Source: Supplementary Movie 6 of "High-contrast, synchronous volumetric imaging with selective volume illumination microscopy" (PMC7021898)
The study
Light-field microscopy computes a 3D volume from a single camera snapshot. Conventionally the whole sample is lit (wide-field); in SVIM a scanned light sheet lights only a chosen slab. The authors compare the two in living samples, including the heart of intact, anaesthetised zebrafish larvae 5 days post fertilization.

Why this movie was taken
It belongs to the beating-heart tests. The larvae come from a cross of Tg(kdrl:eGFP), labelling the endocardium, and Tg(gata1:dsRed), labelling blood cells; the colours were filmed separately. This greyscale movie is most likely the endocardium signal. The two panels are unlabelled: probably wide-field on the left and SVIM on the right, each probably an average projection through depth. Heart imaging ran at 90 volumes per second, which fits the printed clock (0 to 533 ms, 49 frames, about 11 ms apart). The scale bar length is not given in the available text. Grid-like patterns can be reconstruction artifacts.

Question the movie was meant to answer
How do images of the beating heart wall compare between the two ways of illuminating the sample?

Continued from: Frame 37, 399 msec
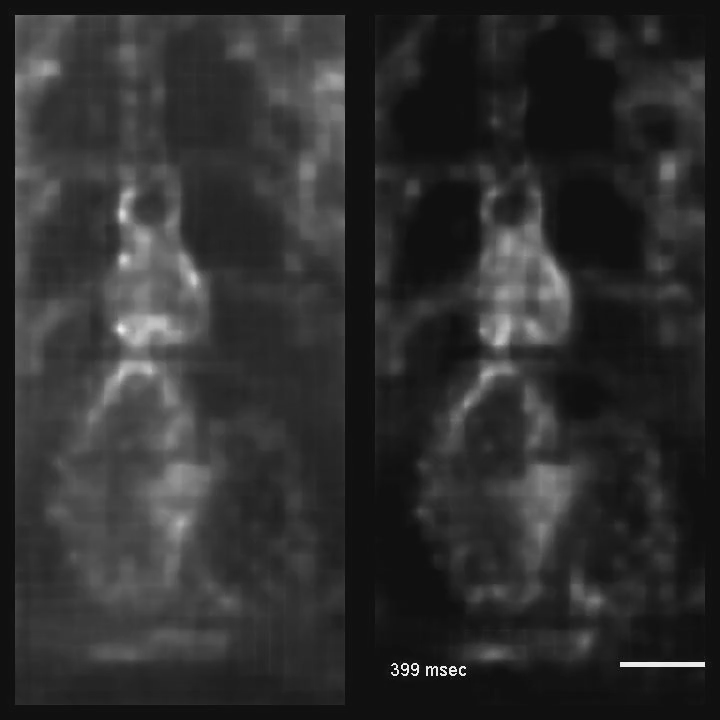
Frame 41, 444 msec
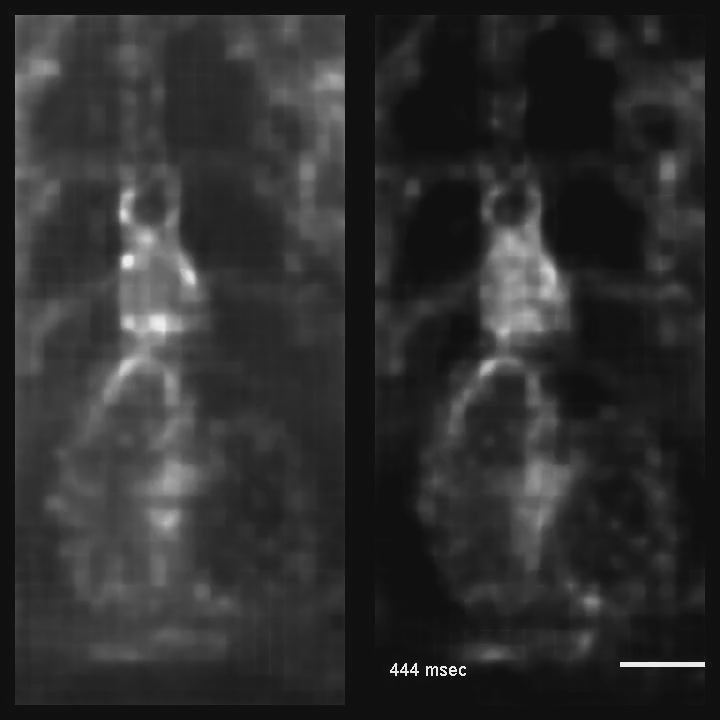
The bulbus is now recoiling in both views while the ventricle finishes its second ejection. In the probable SVIM view, the bulbus midline gap fills, mostly by 422 msec, and its two-lobed base becomes one band that draws slightly headward. Its lining also looks more evenly bright, the reverse of its dimming during distension, as expected if the elastic wall crowds the same endothelial cells into less area. A strand still joins bulbus and ventricle, probably outflow-canal endocardium.

The ventricle's outflow end follows the bulbus headward and its arch rounds, yet the wall beside the atrium keeps moving inward, carrying the narrowing AV wedge. The same mismatch appeared near 188 msec, before relaxation, so the rounding is probably a repeatable effect of bulbus pull or uneven contraction rather than filling. The far-end scallops fade without clear lengthening, perhaps through movement in depth.

Wide-field outer-wall pockets return by 433–444 msec, again suggesting crowded trabeculae near end-systole. The atrium continues to fill slowly: its headward and far walls move slightly outward around a darker lumen.

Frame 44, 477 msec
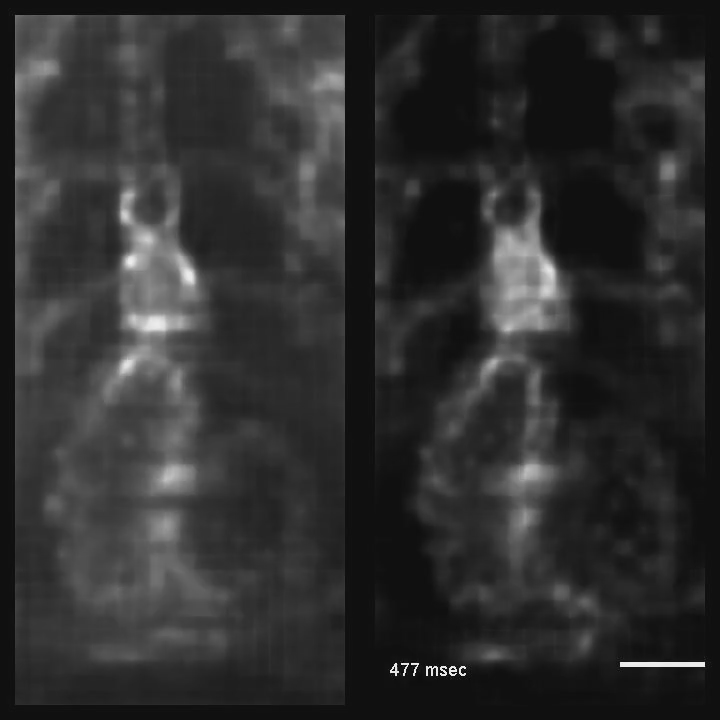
The ventricle is reaching the end of its second contraction while the atrium probably completes its refilling. In the probable SVIM view, the lining below the AV canal continues inward and thins, while scallops and dark pockets return along the outer wall, as expected of trabeculae crowded by shortened muscle. The outflow arch stays narrow rather than opening, supporting the view that its earlier rounding was not filling.

The atrial floor reaches toward the ventricle, mostly by 466 msec, and the dark atrial lumen extends into the vacated space, so the atrium is about as large as it gets in this beat. Wide-field now shows the floor as a slanting strand joining the ventricular wall.

The AV wedge condenses into two patches by 466 msec, as near 222 msec, but the suspected artifact line again separates them, so opening cannot be inferred. The bulbus narrows further in SVIM, chiefly on the side away from the atrium, fitting late recoil. The wide-field ventricular arch becomes kinked, with no clear relaxation yet.

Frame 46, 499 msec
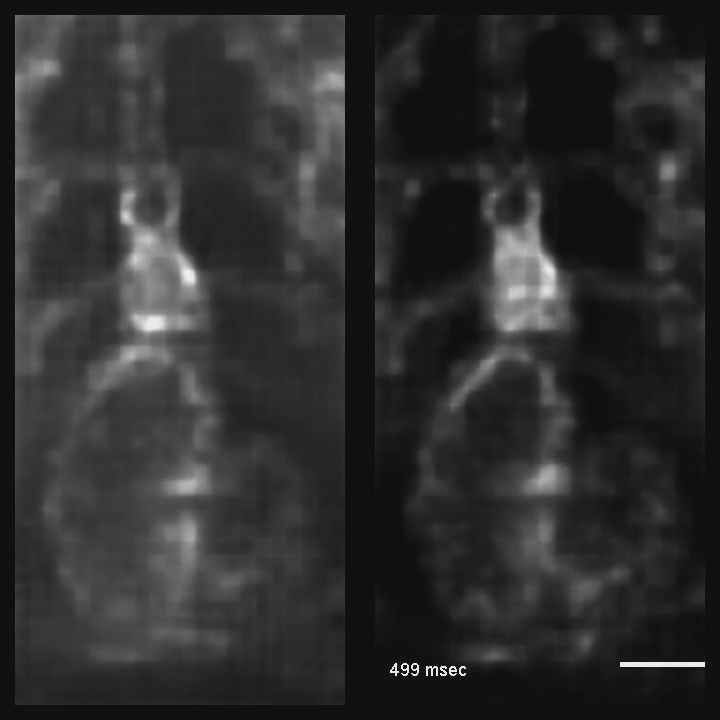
The ventricle has turned from contraction to relaxation, and atrial blood is probably entering it. In the probable SVIM view, the outflow arch begins to spread by 488 msec. By 499 msec it is a smooth, wider curve around a darker lumen, the wall beside the atrium has swung outward, carrying the AV endocardium with it, and the far end has begun to extend. These regions open within about one frame of each other, although scallops persist longest in the far half of the outer wall.

The atrial floor draws headward into a short curved wall and the headward atrial wall moves inward, fitting early atrial contraction; the far atrial wall has not clearly moved in. Wide-field is ahead: its ventricle is a broad oval with the far end extending, and the atrial floor strand has separated from the ventricular wall into a clump.

The bulbus barely changes, as expected late in recoil. The state matches 244 msec, in keeping with the 260 ms period. Valve opening remains inferred, because the suspected artifact line still crosses the canal.

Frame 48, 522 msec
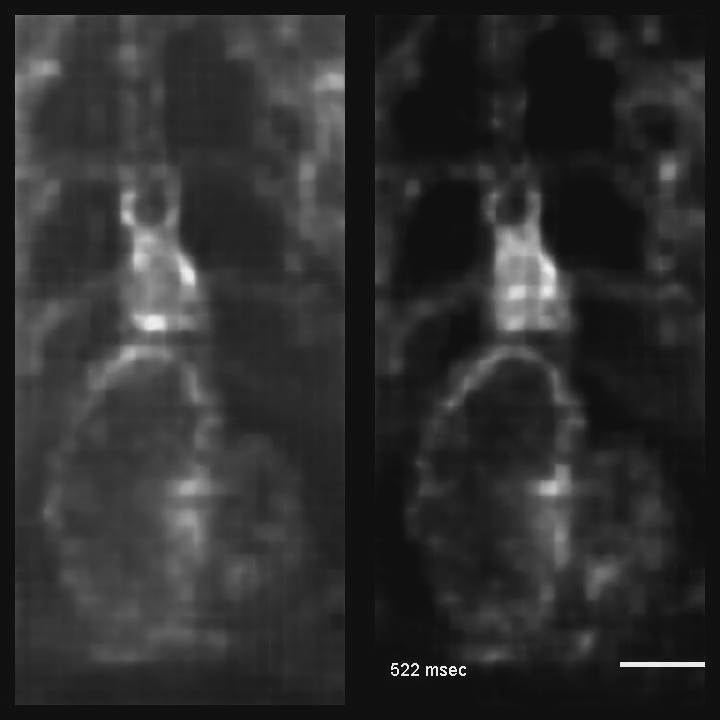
The atrium is now probably contracting actively, pushing blood into a ventricle that continues to fill. In the probable SVIM view, the curved atrial floor thins where it joins the ventricular wall by 511 msec, then separates and gathers into a compact clump by 522 msec. The headward wall moves farther inward, followed by the far wall along its whole length by 522 msec, and the dark lumen becomes patchy. Walls closing from the sides away from the ventricle fit shortening atrial muscle, although movement in depth could add to this.

The ventricle's outflow arch widens evenly and the wall beside the atrium shifts farther outward. Its far end rounds out and reaches its filled position, completing relaxation along the chamber.

The AV endocardium again narrows to a streak with a short projection into the ventricle, as at 266 msec. This recurrence supports a roughly 260 ms period, but the artifact lies at the same level, so the projection may not be a leaflet.

In wide-field, the AV patches draw together while the ventricular outline barely changes, suggesting filling is nearly complete. The bulbus is almost still, its recoil finished.

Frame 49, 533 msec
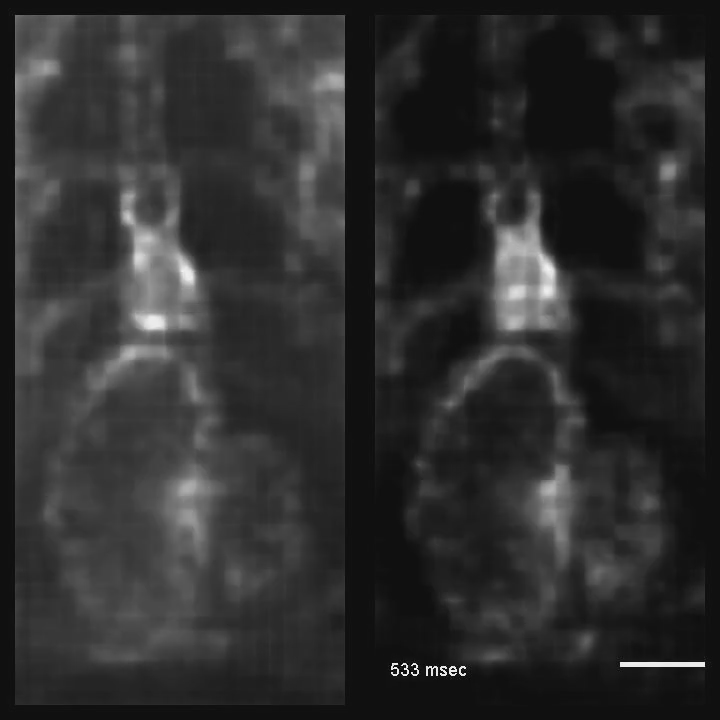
The heart is at the end of its second filling phase, and the inlet is probably starting to close before the ventricle ejects again. In the probable SVIM view, the AV endocardium thickens within 11 ms from a streak with a thin projection into a more compact mass, and the AV patches also merge in wide-field. Cushions or leaflets coming together would fit. The gap across the canal largely fills in both views at the phase seen in the previous beat. Its straight edge keeps to one level in both recordings, so reconstruction probably shapes it, and its filling shows tissue arriving there, through closure or movement in depth.

The atrial floor clump spreads, brighter lining gathers along the far wall and the lumen fills further with signal, so the atrium is near its smallest size and its contraction is probably just ending; no re-expansion is visible yet.

The ventricular outline and bulbus stay almost unchanged, so ejection has not visibly begun. The movie therefore spans about two beats, with SVIM separating the atrial wall better throughout.

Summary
The larval heart moves blood from atrium through the AV canal to the ventricle, then into the elastic bulbus and gill arches. The probable kdrl:eGFP-labelled lining reports wall motion; blood flow and valve states are inferred. The paper's separate Supplementary Movie 7, probably the gata1:dsRed blood cells, supports the flow reading: cells leave through the bulbus while the atrium collects more, then stream from atrium to ventricle within about 40 ms. Its beats are not aligned to this movie.

The heart makes about two beats in 533 ms, one every 260 ms (nearly four per second). From a filled state at 0 ms, the AV endocardium becomes compact by 33 ms and the bulbus distends by 55 ms. Ventricular narrowing spreads from the outflow to the wall beside the atrium (77 ms) and far end (111 ms), while the atrium enlarges until about 211 ms. The bulbus recoils from about 155 ms; the ventricle still looks contracted at 222 ms and is relaxing by 244 ms. The atrium shrinks over the same interval: its headward wall and floor draw in by 244 ms and its far wall by 266 ms, probably atrial contraction, as the ventricle widens.

The second beat repeats this: AV compaction at 299 ms, bulbus distension at 322 ms, recoil by 422–444 ms, relaxation at 488–499 ms, atrial contraction from about 499 to 522 ms and AV compaction again at 533 ms. Times refer to the probable SVIM view; wide-field runs about one frame (11 ms) ahead.

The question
The movie answers this partly. Both views follow the beat with the same period, including ventricular narrowing and bulbus distension. As displayed, the probable SVIM view shows the ventricular lining and the far atrial wall against their lumens with about twice the contrast of wide-field, at most phases of the beat (for example 155 ms), with less haze. Wide-field still shows the atrial outline, the far-end folds (111 ms) and outer-wall pockets, probably between trabeculae (444 ms). Neither view resolves valve leaflets, and a fixed reconstruction edge crosses the canal in both.

The panels' identities are assumed, their beats are slightly out of phase and display scaling may differ. The paper's review file quotes the methods as saying SVIM images were background-adjusted during reconstruction, so part of the contrast gain may be processing. Depth averaging also hides axial resolution, so accuracy in 3D cannot be judged.

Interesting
1. Ventricular narrowing shows first near the outflow and reaches the far end last in both beats (55–111 and 322–377 ms), whereas relaxation appears everywhere within about one frame. Electrical order does not easily explain this: at 100 hours, calcium activation runs from the outer curvature toward the base and ends at the outflow tract (PMC2430899), and at 3 days contraction was strongest near the apex (PMC8284633). Regional stiffness, bulbus tethering or rotation out of the projected plane could contribute. The order in this view is fairly certain, its cause is not. Voltage or calcium imaging with a myocardial marker in 3D would separate electrical from mechanical delay.

2. The bulbus stretches early and starts recoiling about 75 ms before the ventricle relaxes, so it may sustain gill flow as ejection fades. The timing is fairly certain, the flow effect is not. Bulbus volume could be compared with gata1:dsRed cell speed in the gill arches, with and without reduced wall elasticity.

3. The AV endocardium compacts near 33, 299 and 533 ms, perhaps as cushions or leaflets close. The dark gap is a poor opening marker: it is also present at 155 and 444 ms, when the inlet should be closed, and its edge keeps one level in both recordings. Confidence is low. Higher-resolution valve imaging with blood-cell tracking would test for closure and backflow.

